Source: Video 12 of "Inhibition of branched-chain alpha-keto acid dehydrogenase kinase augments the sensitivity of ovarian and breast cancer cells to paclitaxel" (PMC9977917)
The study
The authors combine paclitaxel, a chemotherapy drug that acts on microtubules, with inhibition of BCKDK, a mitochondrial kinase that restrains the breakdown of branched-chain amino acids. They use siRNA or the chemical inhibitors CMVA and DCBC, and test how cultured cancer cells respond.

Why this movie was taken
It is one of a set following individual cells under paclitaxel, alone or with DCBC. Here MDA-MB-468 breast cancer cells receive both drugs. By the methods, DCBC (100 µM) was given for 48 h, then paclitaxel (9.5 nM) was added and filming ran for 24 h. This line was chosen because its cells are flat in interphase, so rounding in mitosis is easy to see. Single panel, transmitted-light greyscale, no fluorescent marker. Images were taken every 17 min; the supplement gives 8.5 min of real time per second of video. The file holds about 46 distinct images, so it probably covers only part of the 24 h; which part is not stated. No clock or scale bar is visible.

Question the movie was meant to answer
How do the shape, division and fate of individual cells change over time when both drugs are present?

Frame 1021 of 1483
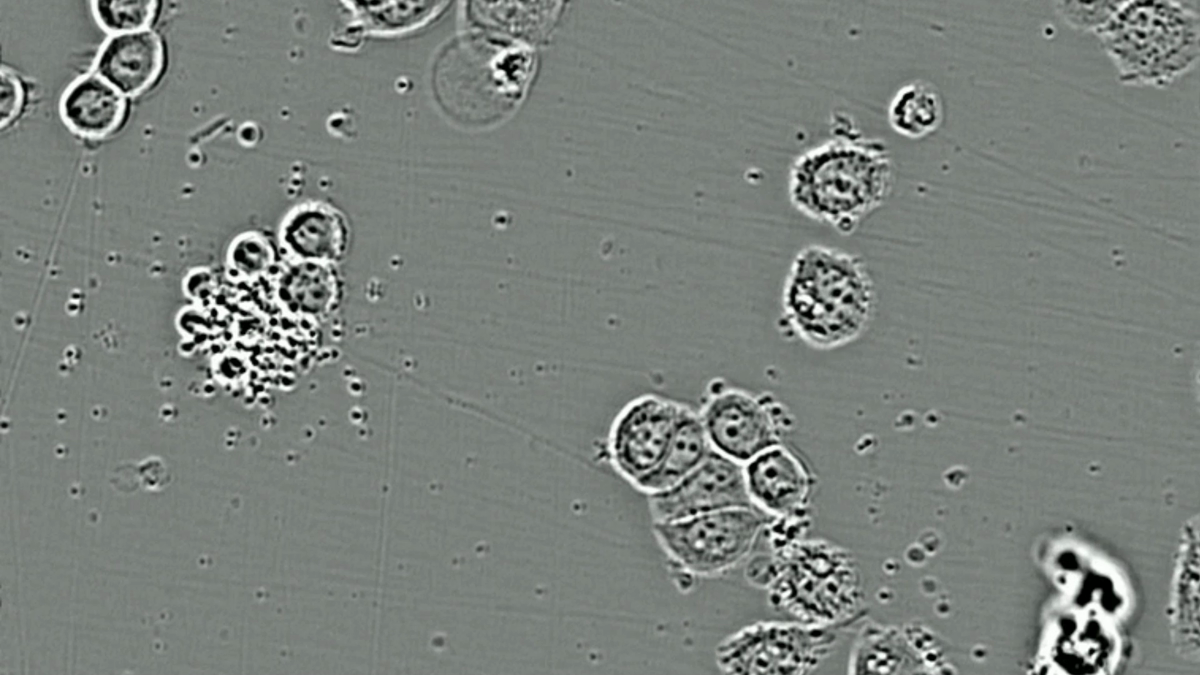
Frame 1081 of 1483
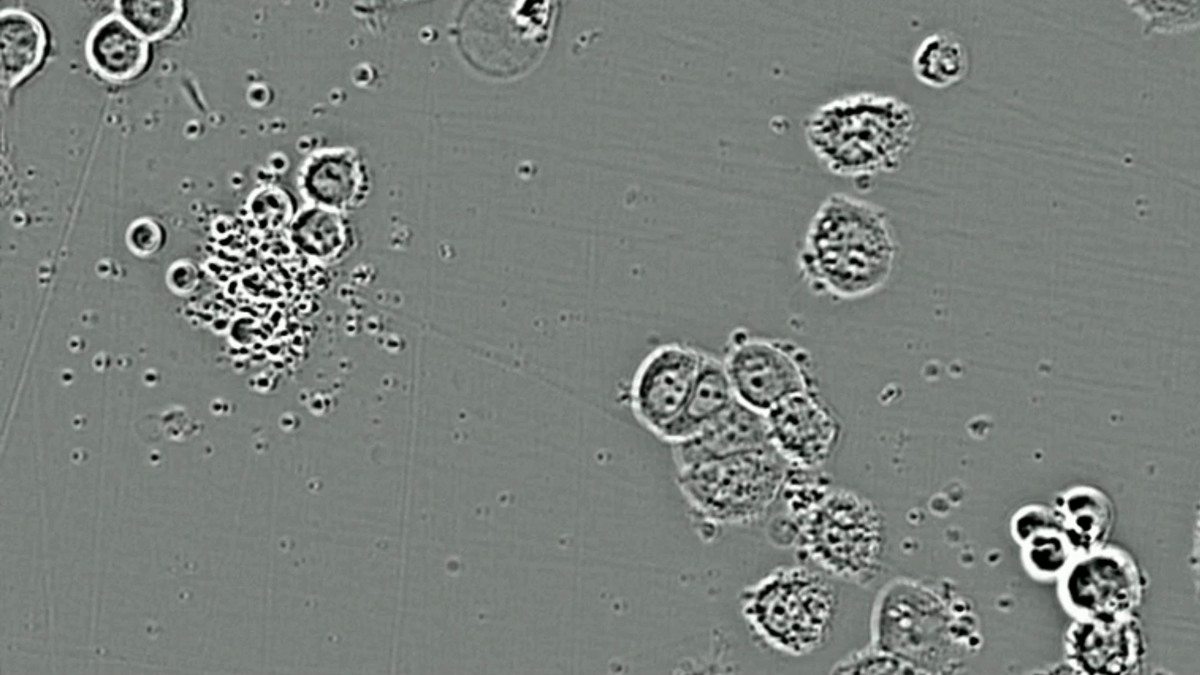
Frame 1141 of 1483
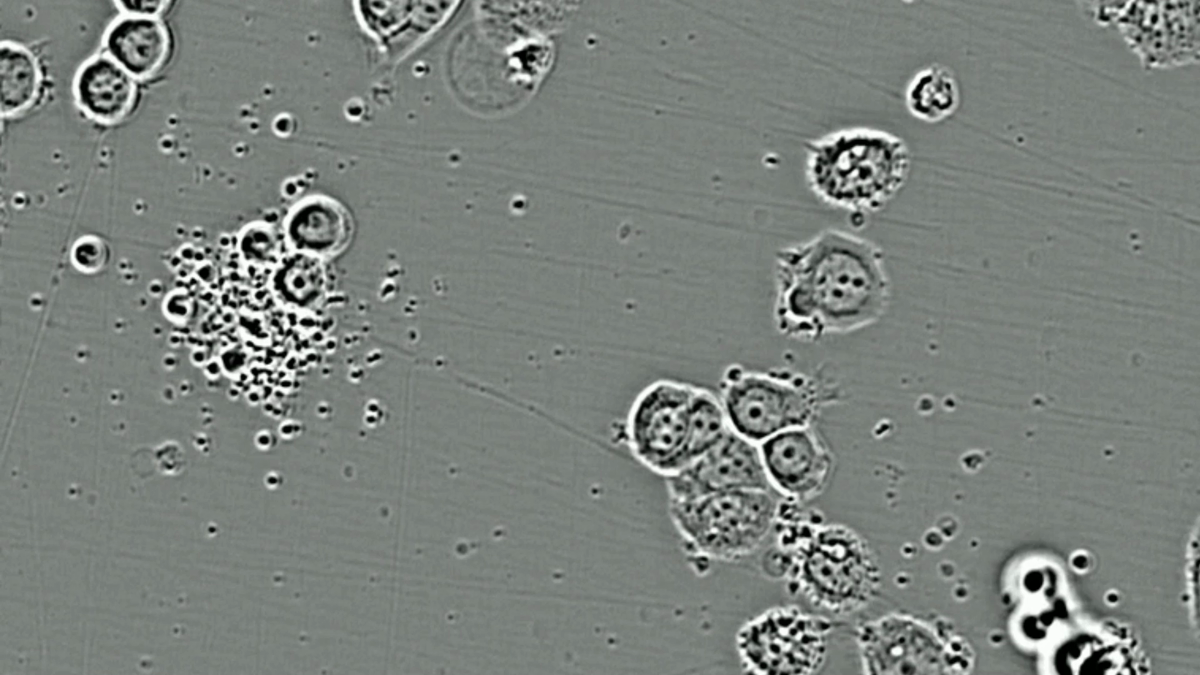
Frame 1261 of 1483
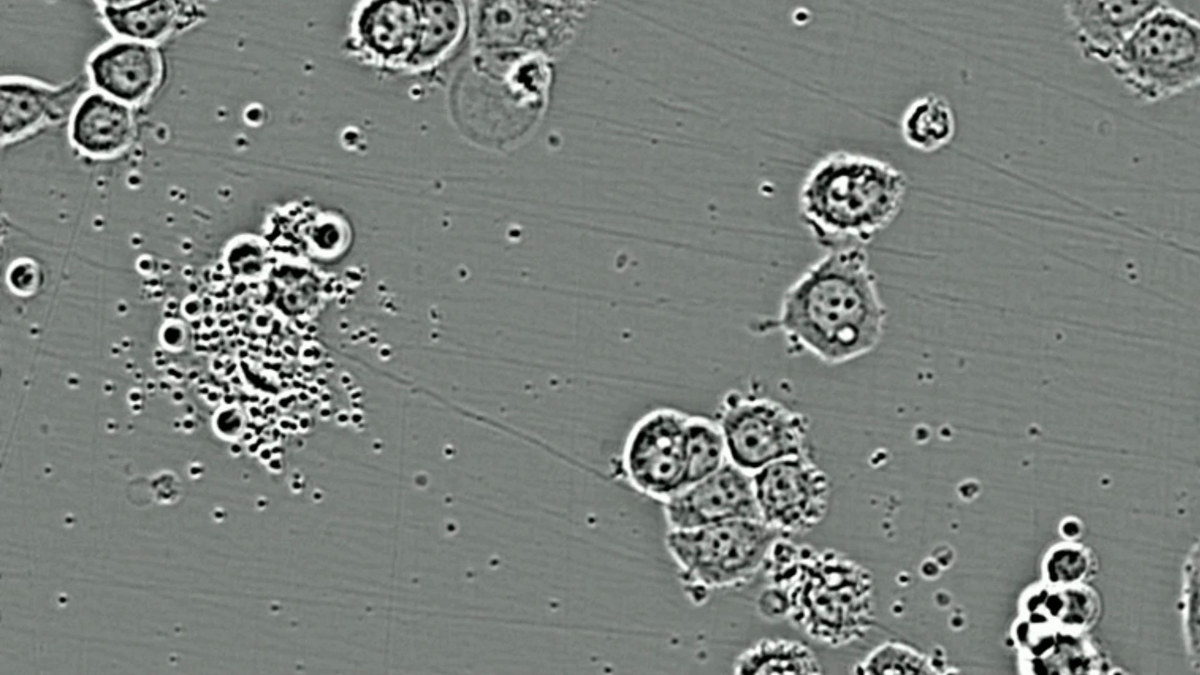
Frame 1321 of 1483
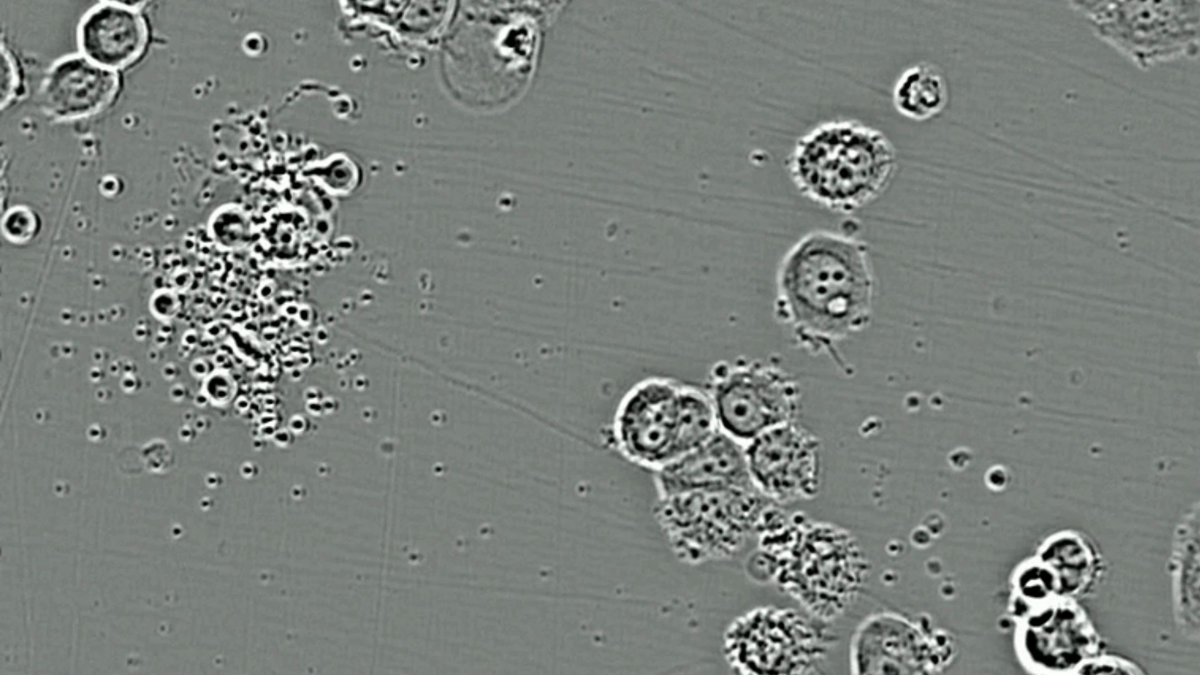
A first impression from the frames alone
A long-rounded cell resolves into three clustered spheres, and a live-looking body is later present in the same group. Seen: an irregular pinched refractile body (1021) is replaced one image later by three similar-sized spheres beside a larger round cell (1081). By 1261-1321 the bodies differ: one is larger, paler and textured, while a smaller one keeps a dense dark core. At 1399 a pale body is drawn out to an angular shape. Known: low-dose paclitaxel can give multipolar spindles and uneven chromosome segregation. Inference: a three-way cleavage could have produced daughters of unequal viability. Apoptotic splitting or unstacking of the earlier trio remains possible, because no plate or furrow is visible and overlap breaks the tracking.

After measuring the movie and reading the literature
Arrested cancer cell seems to split in three
After about four hours balled up under two drugs, one cancer cell was replaced by three round bodies, and later a pale, live-looking body and a dark one remained in their place; a three-way division, already known under paclitaxel, is the likeliest but untested reading.

Paclitaxel holds dividing cells in mitosis, where they ball up. The question is whether one such cell, at the bottom right of this movie, ended its arrest by splitting in three, and whether a product looked alive later. What would settle it (spindle poles, furrows, nuclei, caspase) is not marked in this movie, so cause and survival are untested. The one test I could run, volume, was inconclusive. This is one event in one cell.

The observation stands. The file contains 25 real images, about 17 min apart at 30 frames per second. Three cells sit together: A and B, thick and rounding, and C, flatter. A is a single ball at 721. The group stacks at 781-901, is in line at 961, and is pinched and out of focus at 1021. At 1081 three sharp spheres lie where A was, while B and C are both still there. The spheres therefore account for A, after roughly four hours of rounding, and not for the original trio. A split hidden within 781-961 remains possible.

The spheres measure 19-24 pixels in radius against 37-39 for A early on, about half its volume, and A's fitted radius had already fallen to 27 by 961. Focus can cause this, and so can shrinkage before death. A second edge rule gave a much larger sphere sum. Later, a pale textured body elongates at 1381 and is round at 1441, beside a dark-cored one. Two pale bodies at 1261 may have become one at 1321: volumes agree under one rule and not the other, so re-joining is only a hint.

Other movies help a little. Pinched figures precede apparent two-way divisions in two DCBC+paclitaxel movies. One likely three-lobed cleavage was found in five movies opened, and it is under paclitaxel alone; none was firm in the other four. Blebbing cells in that paclitaxel movie look ragged and fluctuating, unlike these spheres. I favour three-way division (about 55%) over apoptotic splitting (about 25%).

The paper counts division, reversed cytokinesis, re-flattening and lysis, and labels this movie only as lysis. I found no mention of three-way division there. Elsewhere it is established: low-dose microtubule drugs cause tripolar divisions, about 37% of which give three daughters, while others give two through partial cytokinesis failure. Heat stress does similar things.

What is left is one unlabelled example in a new drug combination, and it says nothing about BCKDK. Counting daughters with DNA and membrane labels every 2-3 min, in all arms, would show whether the paper's fate classes hide such divisions.

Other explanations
1. Apoptotic shrinkage and fragmentation of A (about 25%). For: falling radius before the split, half volume, dark cores, debris beside the group at 1381, lysis is this movie's labelled theme. Against: smooth spheres, a pale textured body that elongates and re-rounds, no burst into granules as in the left-hand cluster.
2. Unstacking of bodies already separate (about 10%), including an earlier, unseen split of A during 781-961. For: overlap and dark lens-like shapes at those images. Against: A, B, C separable at 721 and 961, and B and C still present beside the trio.
3. Two-way division plus a large bleb, fragment or passing body (about 10%). For: only two clearly different bodies at 1321. Against: all three spheres far exceed the floating particles.
4. Decoding, drift or focus artefact as the whole explanation: excluded, because the spheres are sharp at 1081; focus does make 1021 and 1141 uninterpretable.
5. A BCKDK-specific effect: not supported, since the one similar case is under paclitaxel alone.

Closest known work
Nearest opened: PMC10602348 (passages): low-dose paclitaxel and other microtubule drugs give multipolar divisions, mostly tripolar; about 37% of tripolar divisions yield three daughters, others two through partial cytokinesis failure (MCF10A time-lapse, H2B); progeny usually inviable. Same: three-way division and 3-to-2 outcome. Differs: cell line, no BCKDK inhibitor, DNA labelled. Left as new: only one unlabelled example in MDA-MB-468 under DCBC plus paclitaxel.
PMC6721694 (opened by passages): multipolar division, cytokinesis failure and fusion in heat-stressed MCF-7 and MGC-803. Similar behaviours, different trigger.
Abstract only, not opened: PMC2289843 (near-random segregation in multipolar cancer mitoses), PMC9578210 (RAD6 inhibition with paclitaxel in triple-negative cells), PMC11203710 (paclitaxel multipolar spindles).
The searches made were not aimed at BCKDK itself; none returned this with BCKDK inhibition.

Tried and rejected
Volume conservation as proof of cleavage: rejected, since halo width changes with focus and two edge rules gave sphere sums of 27k and 49k. Volume match as proof of re-joining: rejected, since it holds with the first rule and not the second. Circle fits for 1201 right and 1441 dark were on wrong edges and discarded. MOESM10 trio with a Y-shaped border as a second case: its lower cells were already separate at frame 1. MOESM9 trio: already three cells early on, going to four by an ordinary-looking division.

